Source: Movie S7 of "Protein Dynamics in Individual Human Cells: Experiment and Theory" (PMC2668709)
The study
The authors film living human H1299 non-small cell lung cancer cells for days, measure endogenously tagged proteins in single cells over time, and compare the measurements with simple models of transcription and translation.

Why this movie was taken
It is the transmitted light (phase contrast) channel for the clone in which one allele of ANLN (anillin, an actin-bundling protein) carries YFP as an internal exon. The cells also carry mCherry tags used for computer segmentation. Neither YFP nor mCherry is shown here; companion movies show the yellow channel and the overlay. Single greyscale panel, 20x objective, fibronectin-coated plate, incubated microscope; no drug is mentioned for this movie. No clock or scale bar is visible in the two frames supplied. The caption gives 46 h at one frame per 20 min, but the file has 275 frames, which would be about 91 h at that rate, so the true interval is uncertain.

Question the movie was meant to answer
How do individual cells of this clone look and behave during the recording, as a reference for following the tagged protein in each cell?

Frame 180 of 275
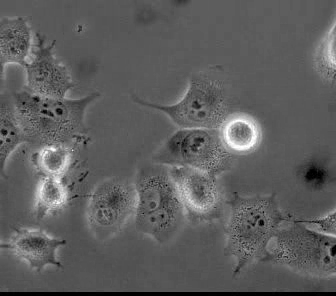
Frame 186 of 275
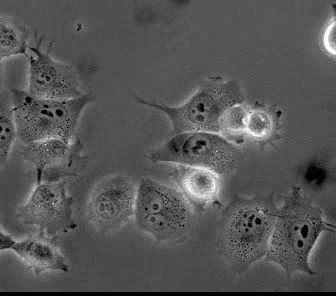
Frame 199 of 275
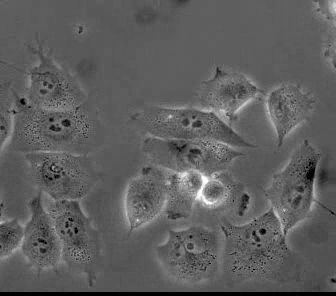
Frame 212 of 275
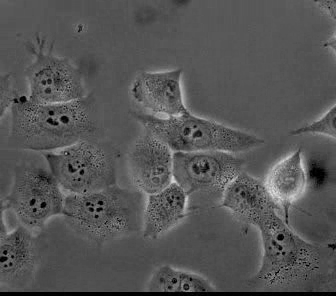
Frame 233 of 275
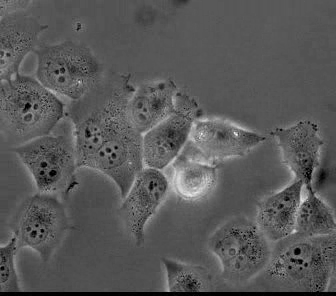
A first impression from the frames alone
Two separately spread sisters lose their border some 50 frames after cleavage and then behave as one binucleate cell. Seen: the sisters divide at 175-177, spread as separate cells joined by a dark link at 186, and show a clear line between them through 225. The line is gone by 227-228. From 228 to 275 their nuclei lie side by side, granules pool on one side of both, and the sheet moves as a unit with no internal edge. Known: anillin helps stabilise the ring and midbody, and furrows can regress when the bridge is not cut. Unusual: regression usually comes soon after furrowing, but these cells had spread, recovered nucleoli and moved for about 50 frames (about 8 h if 10 min per frame). Inference: either a bridge stayed open and widened late, or sisters fused. Thin overlap is less likely after nearly 50 frames without a border.

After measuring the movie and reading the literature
Separated sister cells merge again hours after dividing
In one of three sister pairs followed for long enough, two lung cancer cells that had divided, spread out and kept a clear border for about eight hours lost that border and went on as what looks like one cell with two nuclei; why is not shown.

What cannot be settled comes first. No membrane, septin or microtubule marker exists here, no cytoplasmic exchange was tested, and I did not measure how long border dots last in sisters that separate normally. The merging is seen in 1 of 3 sister pairs tracked for at least 50 frames; its mechanism is inferred.

The division looks ordinary. The mother is round at 172-175, in anaphase at 176 and cleaved at 177; by 190 the daughters have spread. A border separates them from about 192 to 225. It is missing from its centre at 226, a stub at 227 and gone at 228; by 230 the nuclei touch. Their spacing then stays at 28.1 +/- 0.9 pixels to 275, against 47.0 +/- 6.2 before, while the pair travels over 120 pixels. No border returns in the frames viewed, and other borders stay sharp. I put one binucleate cell at about 90%.

Several measurements are weaker than they look. Nuclear anillin levels become equal, but so they do in an unmerged pair. Over 22 frames, unmerged sisters also held a steady distance and a steady ratio. The border index is low at 200-201 although a border is visible.

The anillin channel gives a clue. A spot lies on the sister border at 194-203 beside a dark phase dot, and a dark dot remains there in most frames at 210-225. By eye it is gone when the border opens; the detector cannot confirm this, because granules move in. I favour a bridge that was never cut (about 60%) over re-fusion of separated sisters (about 28%). The fading of anillin over 20 frames before opening fits either.

The delay is about 50 frames. Captions disagree, 46 h or 92 h; a mother undivided over frames 60-165 and cycles of 17-22 h favour 10 minutes per frame, so about 8 hours.

The paper's ANLN figures S7 and S8 and the searched text do not report it; S1-S6 and main Figures 1-7 were not opened. The nearest work, PMC4891019, reports merging 4-16 hours after division in chrysotile-treated RPE-1 and lung cancer cells, sometimes with the bridge apparently resolved. PMC6702736 shows late regression after detachment. New here is only one example without a mentioned drug and with anillin visible. None was noticed in sampled frames of 2 other movies.

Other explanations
1. Re-fusion of sisters after completed abscission, about 28%. For: complete-looking border, long delay, no anillin at the border when it opens. Against: dark dot on the border up to 225. The data do not separate this firmly from the preferred reading.
2. Overlap or an invisible border without mixing, about 10%. For: equal YFP and steady spacing also occur briefly in unmerged cells; no exchange test. Against: no edge or separation to 275, pooled granules, spacing SD 0.9 px over 44 frames.
3. Focus or compression hiding the line, under 2%: other borders stay sharp, frame differences ordinary.
4. Early furrow regression: excluded by bordered, spread sisters at 192-225.
5. Tag or light damage as an upstream cause: not testable with one event.

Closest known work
Nearest: PMC4891019 (opened). About 20% of chrysotile-treated mitotic RPE-1 and LC-HK2 lung cancer cells regressed to multinucleate cells after 4-16 h in cytokinesis; one RPE-1 pair approached and fused after 7 h; in some the bridge seemed resolved first; anillin mislocalised. Same: delay, sequence, outcome. Left as new: one event with no drug mentioned, in H1299, with the anillin channel alongside.
PMC6702736 (passages opened): after detachment, fibroblast sisters keep a septin-stabilised bridge without midbody; anillin is degraded in interphase; some regress late. Differs: detachment causes the arrest.
PMC5192180 (passages opened): failed exit from the abscission checkpoint gives binucleate cells. Differs: Aurora B / PKC epsilon perturbed.
PMC3909275 (not opened, search abstract only): anillin and septin in bridge maturation.

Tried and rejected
Nuclear YFP equalising as proof of shared cytoplasm: rejected, an unmerged pair converged too. Low ratio SD and steady spacing as proof: weakened, unmerged pairs reach similar values in 22-frame windows. Automatic dot detection as proof that the dot vanishes: failed, granules are picked up after 226. Tracking of sisters born 153, 181 and 196 failed or mixed up cells and was not used. A YFP dot cluster by the upper sister lies away from the sister border. Not run: duration of border dots in normal sisters; frame-by-frame search of S1 and S4.

